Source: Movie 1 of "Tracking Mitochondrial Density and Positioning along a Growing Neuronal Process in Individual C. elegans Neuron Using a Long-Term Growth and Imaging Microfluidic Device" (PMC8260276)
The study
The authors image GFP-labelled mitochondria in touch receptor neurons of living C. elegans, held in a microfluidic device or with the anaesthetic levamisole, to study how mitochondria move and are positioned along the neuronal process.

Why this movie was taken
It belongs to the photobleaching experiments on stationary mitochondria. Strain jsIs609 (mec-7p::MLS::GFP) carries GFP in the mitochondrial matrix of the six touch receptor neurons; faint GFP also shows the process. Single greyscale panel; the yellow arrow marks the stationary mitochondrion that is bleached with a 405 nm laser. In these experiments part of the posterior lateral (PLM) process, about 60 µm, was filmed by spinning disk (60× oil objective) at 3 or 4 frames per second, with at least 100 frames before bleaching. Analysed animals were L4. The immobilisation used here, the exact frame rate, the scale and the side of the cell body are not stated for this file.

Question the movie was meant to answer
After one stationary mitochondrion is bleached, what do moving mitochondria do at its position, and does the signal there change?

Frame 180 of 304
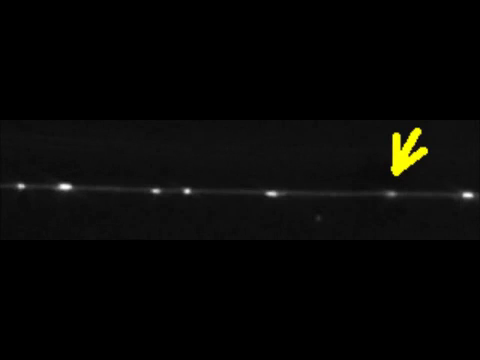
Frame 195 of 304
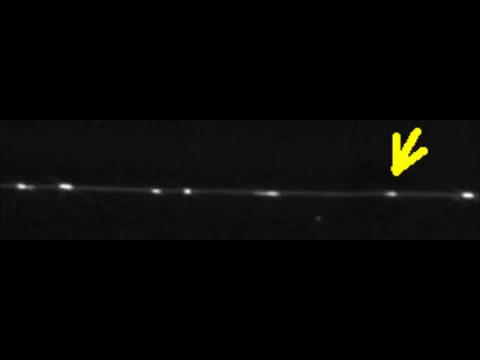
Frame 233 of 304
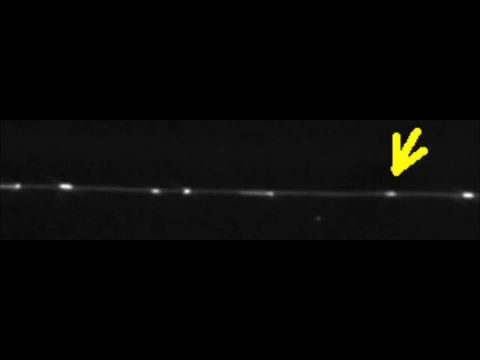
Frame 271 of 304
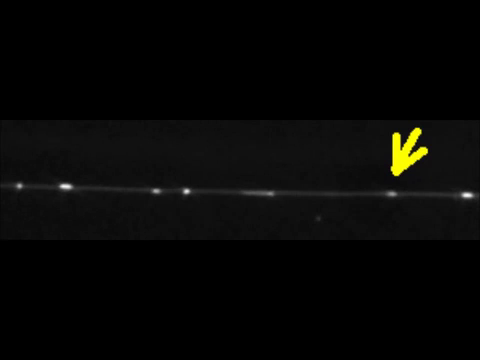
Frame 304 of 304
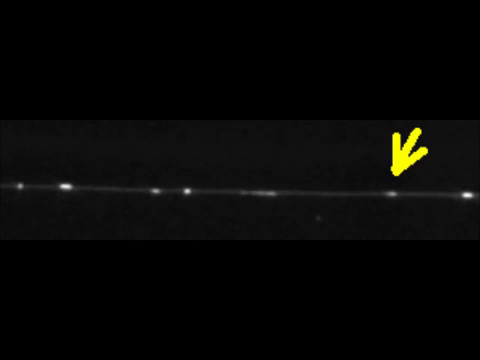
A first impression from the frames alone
A stretched mitochondrion holds a body-to-tail brightness difference for many seconds, unlike the near-instant mixing at the target. Seen: after the dim body from the target reaches it, this docked mitochondrion gains a tail reaching most of its length by about frame 208. The tail persists to frame 304 while the body dims slowly and stays brighter for most of that time. Known: free matrix GFP should even out over a few micrometres within seconds. Inference: the tail may be connected through a constricted neck or partly closed cristae, or be a stalled division with restricted exchange. A thicker body and thinner tail could also give different brightness at equal concentration. Two mixing rates within one process are not explained by the background.

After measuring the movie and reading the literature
Stretched mitochondrion keeps a bright end and dim tail
In one worm nerve cell, a docked mitochondrion that meets a dimmer moving one is drawn into a long tail that stays dimmer than its head; quick sharing of contents plus a change of shape explains this at least as well as slow mixing, but thickness and mixing were not measured.

Untested first: this file cannot show thickness, matrix continuity or fusion directly, and the event is one of one. Neither of the two other movies contains a comparable transit.

What is seen is clear. A dim traveller leaves the bleached target and meets the next dock at about frames 180-185. The dock gains a leftward tail, about 32 pixels long with the body, and its right end stays brighter to the end. The ratio falls from 2.1 to 1.65 and levels near 1.6.

The proposed contrast, slow mixing here against instant mixing at the target, does not hold. At the target GFP also jumps within about three frames, and a dim tail then sits beside a bright body for about 18 frames at a ratio of 4.2-4.7. Docks 186 and 20, not bleach targets, hold ratios near 3; dock 461 averages 2.2 but drifts. All four of these tails later leave, so overlap there is possible.

Nor does this tail start dim and fill slowly. Once clear of the body it is about twice as bright as the arriving organelle and does not build up. Over those frames the total is conserved (x0.98), with about 4000 units lost from the body and 4500 gained by the tail. Two unfused organelles fit this poorly. Passing does not always change a dock: of three unbleached docks with clean readings, two dimmed and one did not.

The late phase is undecided, and part of it goes against me. If total intensity is held constant, about 8% moves from body to tail. Two of five reference docks agree; three give almost no gain but leave 11-15% missing. Continued drawing-out and slow exchange both fit. The rear edge of the body retracts, which favours shape. Every structure is at the resolution limit, so a 1.3-1.45-fold diameter difference is inferred, not measured.

The source paper draws this tail in Fig 3-2F, labelled a split, but the passages read do not discuss it, and the profiles in panel G stop earlier. Movie legends appear permuted against the figure. The nearest known work, in Drosophila axons, shows stationary mitochondria recovering abruptly by fusion with passing ones (PMC4705540); pulled body-tail shapes are known in cultured cells (PMC10998583). What remains is one further example.

Quick sharing followed by stretching: about 0.65. A true exchange barrier: about 0.20. Overlap: 0.10. Artefact alone: 0.05. Photoactivating only the body would decide.

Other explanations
(a) Restricted exchange (neck, partly closed cristae, stalled division). FOR: ratio falls with tau about 33 frames; self-normalised transfer of about 8%, matched by 2 of 5 references. AGAINST: tail bright from the first resolvable frames; ratio levels near 1.6, not 1; body retracts; the target shows the same jump-plus-dim-tail. Likelihood 0.20.

(b) Two overlapping, unfused mitochondria. FOR: distinct body and tail; tails at 186, 20, 461 and the target later leave. AGAINST: tail (5361) exceeds the newcomer (about 2800, about 3600 after refocus gain) while the body loses about 4000. Control: of 3 unbleached docks crossed with a clean before and after, 2 were dimmer afterwards (20: x0.67, references x0.88-0.96; 156: x0.82, references x0.89-0.94) and 1 was not (64: x0.96, reference x0.97). Passing therefore often, not always, alters a dock. Likelihood 0.10.

(c) Artefact alone. FOR: refocus at 179/180, fading, mild late defocus. AGAINST: tail forms after the refocus and advances while neighbours keep their shape. It may add to late dimming. Likelihood 0.05.

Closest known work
Nearest: PMC4705540 (opened). Drosophila axons: 27 of 35 fusion/fission events were between stationary and moving mitochondria; bleached stationary mitochondria recovered abruptly when movers passed (17 of 23 recoveries by combined fusion and fission). Same: content exchange at docks. Differs: no body-versus-tail brightness in passages read. Left as new: only that one fused C. elegans dock was drawn into a stable unequal body and tail.
PMC10998583 (opened): pulling gives a round body with thin tail in cultured cells; same shape, not axonal, no dim partner.
PMC3981180 (opened): photoactivated matrix GFP covers its maximal area by 2 s; contiguous HeLa mitochondria can stay matrix-separate.
PMC8260276 (source, opened): plots the event, does not discuss it.
PMC7478960 and PMC3359327 (search abstracts only): KIF5B tubulation; paired fusion-fission.

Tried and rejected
Lateral width as thickness: PSF-limited. Separating slow exchange from bleaching: five references disagree, and mass conservation gives 8% transfer, so undecided. My earlier statements that the tail does not gain late on, that a passing organelle would leave the dock at its former level, and that the target ratio was 8.7 are withdrawn or narrowed. Docks 186 and 461 as before/after controls: their 'before' already includes the overlapping mover, so not counted. Straight-row kymographs of the other movies failed; redone along the curve. Part of a check crashed; redone in a check.

